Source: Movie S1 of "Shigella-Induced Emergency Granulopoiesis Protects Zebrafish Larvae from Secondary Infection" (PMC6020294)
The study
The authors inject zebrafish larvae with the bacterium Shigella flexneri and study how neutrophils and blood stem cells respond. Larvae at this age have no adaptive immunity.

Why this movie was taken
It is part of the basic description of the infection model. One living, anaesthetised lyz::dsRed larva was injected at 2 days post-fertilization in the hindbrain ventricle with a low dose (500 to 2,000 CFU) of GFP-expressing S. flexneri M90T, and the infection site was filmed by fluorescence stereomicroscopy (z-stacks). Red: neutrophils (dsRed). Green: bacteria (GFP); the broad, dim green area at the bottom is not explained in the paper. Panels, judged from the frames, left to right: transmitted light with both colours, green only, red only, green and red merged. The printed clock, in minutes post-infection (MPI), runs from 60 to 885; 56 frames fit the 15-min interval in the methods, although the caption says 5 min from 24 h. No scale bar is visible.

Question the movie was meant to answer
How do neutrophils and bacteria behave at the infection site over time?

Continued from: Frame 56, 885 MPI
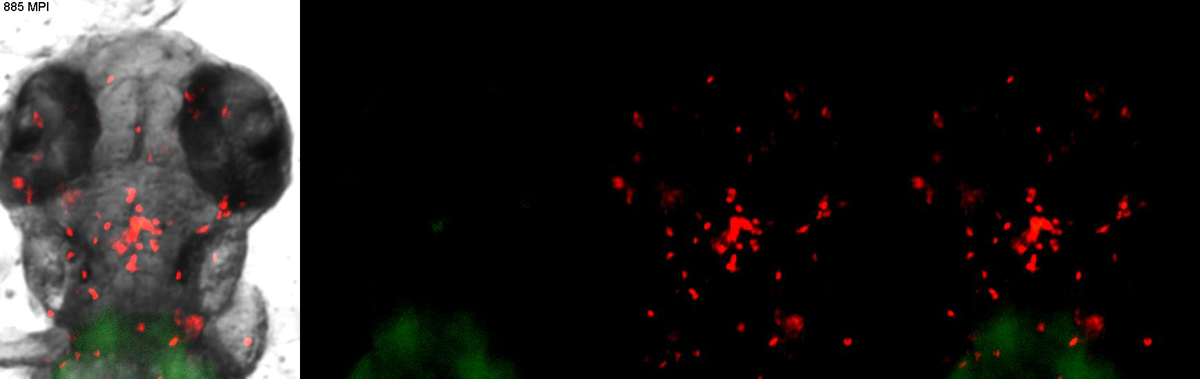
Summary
Neutrophils defend this larva by gathering from the head on bacteria confined to the hindbrain. At 60 MPI the GFP-positive Shigella form one compact mass, with few lyz::dsRed cells nearby. Neutrophils make a transient cluster against it at 105 MPI. A larger, swarm-like aggregate forms by 180 MPI and covers the bacteria by 255 MPI. It then loosens and repacks repeatedly: it is open at 360, broad and lobed at 465, opened at 780 and dense again at 810 MPI. Neutrophil signal elsewhere in view does not shrink to match, so the pool is probably refilled from outside the view or from deeper tissue. Bacterial or damage signals, and probably relay between neutrophils, would attract cells and hold them there, as in other zebrafish infections and wounds; none of these signals is visible here. Bacterial GFP falls fast at first, to 40% by 150 MPI and 15% by 210 MPI, starting before neutrophils cover it. It is near 9% at 300 MPI, then declines slowly with flicker, is weakest around 780 MPI (about 2%) and is back at 6 to 7% at 870 to 885 MPI, without visible spread. At 885 MPI the swarm remains, branched and ringed by separate cells, over this remnant. The infection looks contained, but neither sterile clearance nor inflammatory resolution is shown.

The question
The movie answers the question partly. It shows clearly that neutrophils accumulate at the infection site and stay there dynamically (compare 60, 180, 465 and 885 MPI), while bacterial GFP stays confined and declines, mostly in the first four hours. It does not show that neutrophils cause the decline. In other zebrafish work, low-dose Shigella fell by more than 90% within 48 hours and neutrophils degraded the bacteria they engulfed (PMC3764221), but overlap in projection cannot prove engulfment here. Bleaching, phagosomal quenching and unlabelled macrophages could all contribute. Masking by neutrophils is unlikely, because GFP held steady as cover became complete (225 to 270 MPI). Much of the later flicker follows the yolk signal and is optical, as in the dip before 420 MPI. The early loss is much larger than the yolk's dimming. Fifteen-minute sampling prevents tracking of individual cells. One larva without a mock-injected control cannot separate responses to Shigella from responses to the needle wound.

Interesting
First, the swarm persists after most bacterial GFP is lost (300 to 885 MPI), and the loss slows once the bacteria are covered. Surviving bacteria, debris or neutrophil-derived signals could sustain it. The persistence is clear but its cause is unknown. Plating for CFU, injecting killed bacteria or PBS, and blocking LTB4 signalling would help separate these.

Second, the swarm opens and repacks repeatedly (360 to 465, 780 to 810 MPI). This could reflect pulsed attractant release or cells exchanging with the surrounding pool; clusters at zebrafish tail wounds can also dissipate and re-form (PMC8298094). The shape changes are clear, but exchange is only probable and no regular period is established. Photoconverting core neutrophils and filming every minute in 3D would test it.

Third, neutrophils gather away from visible bacteria, behind the eyes and repeatedly near one pectoral fin (285 to 345, 555 to 600, 870 MPI), and briefly form a row toward one ear (690 MPI). These sites could be local tissue cues, resident pools or routes of travel. The gatherings are clear but their function is a guess. Vessel and macrophage reporters, with mock-injected controls, could distinguish these.

